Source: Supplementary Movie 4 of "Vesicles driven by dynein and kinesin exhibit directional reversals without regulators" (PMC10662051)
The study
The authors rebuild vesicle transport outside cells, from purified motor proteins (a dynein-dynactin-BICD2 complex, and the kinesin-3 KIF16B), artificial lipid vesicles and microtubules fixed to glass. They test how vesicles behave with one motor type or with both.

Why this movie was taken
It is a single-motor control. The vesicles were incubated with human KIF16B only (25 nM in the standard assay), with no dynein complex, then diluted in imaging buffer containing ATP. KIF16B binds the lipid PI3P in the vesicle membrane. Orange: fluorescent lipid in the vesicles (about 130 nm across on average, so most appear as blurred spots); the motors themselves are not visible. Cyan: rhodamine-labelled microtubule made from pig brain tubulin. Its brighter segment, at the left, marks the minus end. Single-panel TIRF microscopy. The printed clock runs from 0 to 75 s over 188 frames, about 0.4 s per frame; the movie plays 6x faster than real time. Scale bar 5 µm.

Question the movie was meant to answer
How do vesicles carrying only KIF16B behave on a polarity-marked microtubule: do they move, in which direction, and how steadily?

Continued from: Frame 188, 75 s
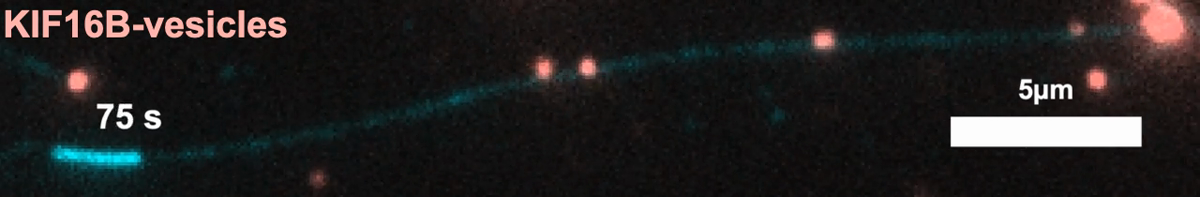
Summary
KIF16B uses its PX domain to hold PI3P vesicles and ATP to step toward the microtubule plus end. Six vesicles were already on the track at 0 s, and all had moved away from the bright minus-end segment by 2 s. Others were captured throughout (for example at about 2, 4, 10, 24, 33, 52–53, 69 and 74 s), some running at once. Vesicles alternated runs, mostly at 0.3–0.9 µm/s and briefly near 1 µm/s, with pauses lasting up to several seconds. The fastest runs match the 0.95 µm/s reported for single truncated KIF16B dimers (PMC9364601), so most vesicles travel below that pace. Neighbours paused independently while staying attached, so local or vesicle-specific causes fit better than ATP loss. Faster vesicles caught slower ones, and several joint spots later separated (14–16, 37–39, 57 and 64–68 s), so those pairs had not fused. Arrivals accumulated in a cluster at or near the plus end, which shrank abruptly at about 22 s and then rebuilt. Some encounters failed, and running vesicles probably detached near 49, 60 and 72 s. Motor number and engagement cannot be seen, so the causes of pausing remain inferred.

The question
Vesicles carrying only KIF16B move, with net travel toward the plus end on the marked track, but unsteadily. The movie answers direction clearly: successive frames from 0 to 75 s show vesicles leaving the minus-end side while the bright segment stays put, and no clear reversal occurs. Backward shifts of about 0.2 µm fall near position jitter; in the paper's two-motor movie (Supplementary Movie 5), vesicles run both ways and reverse over microns, which would have been obvious here. One caveat is a vesicle that moved away from the segment's outer end at about 65 s on a dim filament whose polarity and connection to the track are unknown. Steadiness is answered partly. The 8–10 s and 39–43 s stalls, the later restarts and the persistent creepers show variable pace, but one microtubule is a small sample. Without motor labels or motor-free vesicles, this movie alone cannot prove that every binding or pause involves KIF16B.

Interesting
First, some vesicles creep at about 0.3 µm/s for many seconds where others run at 0.6 µm/s (16–21, 27–31 s). This could reflect motor number or coordination; I am fairly confident of the difference, less of its cause. Labelled KIF16B, counted per vesicle across a range of motor densities, would test it.

Second, vesicles meet and separate without fusing, and twice a dim vesicle arriving from behind a brighter one leaves in front of it (10–16 and 27–39 s). Motor teams may use different protofilaments to pass obstacles. Separation is clear; overtaking is fairly well supported, because brightness and pace both follow the vesicle. Two vesicle colours and three-dimensional tracking would settle identity and path.

Third, vesicles collect distally, yet much of the cluster vanishes within about 0.4 s near 22 s. KIF16B may hold on at the plus end, a second filament passing beside the cluster may trap cargo, or vesicles may aggregate and release together. Accumulation is clear; its mechanism is uncertain, partly because the image edge is close. A wider field, a plus-end marker and motor-free vesicles would distinguish these.

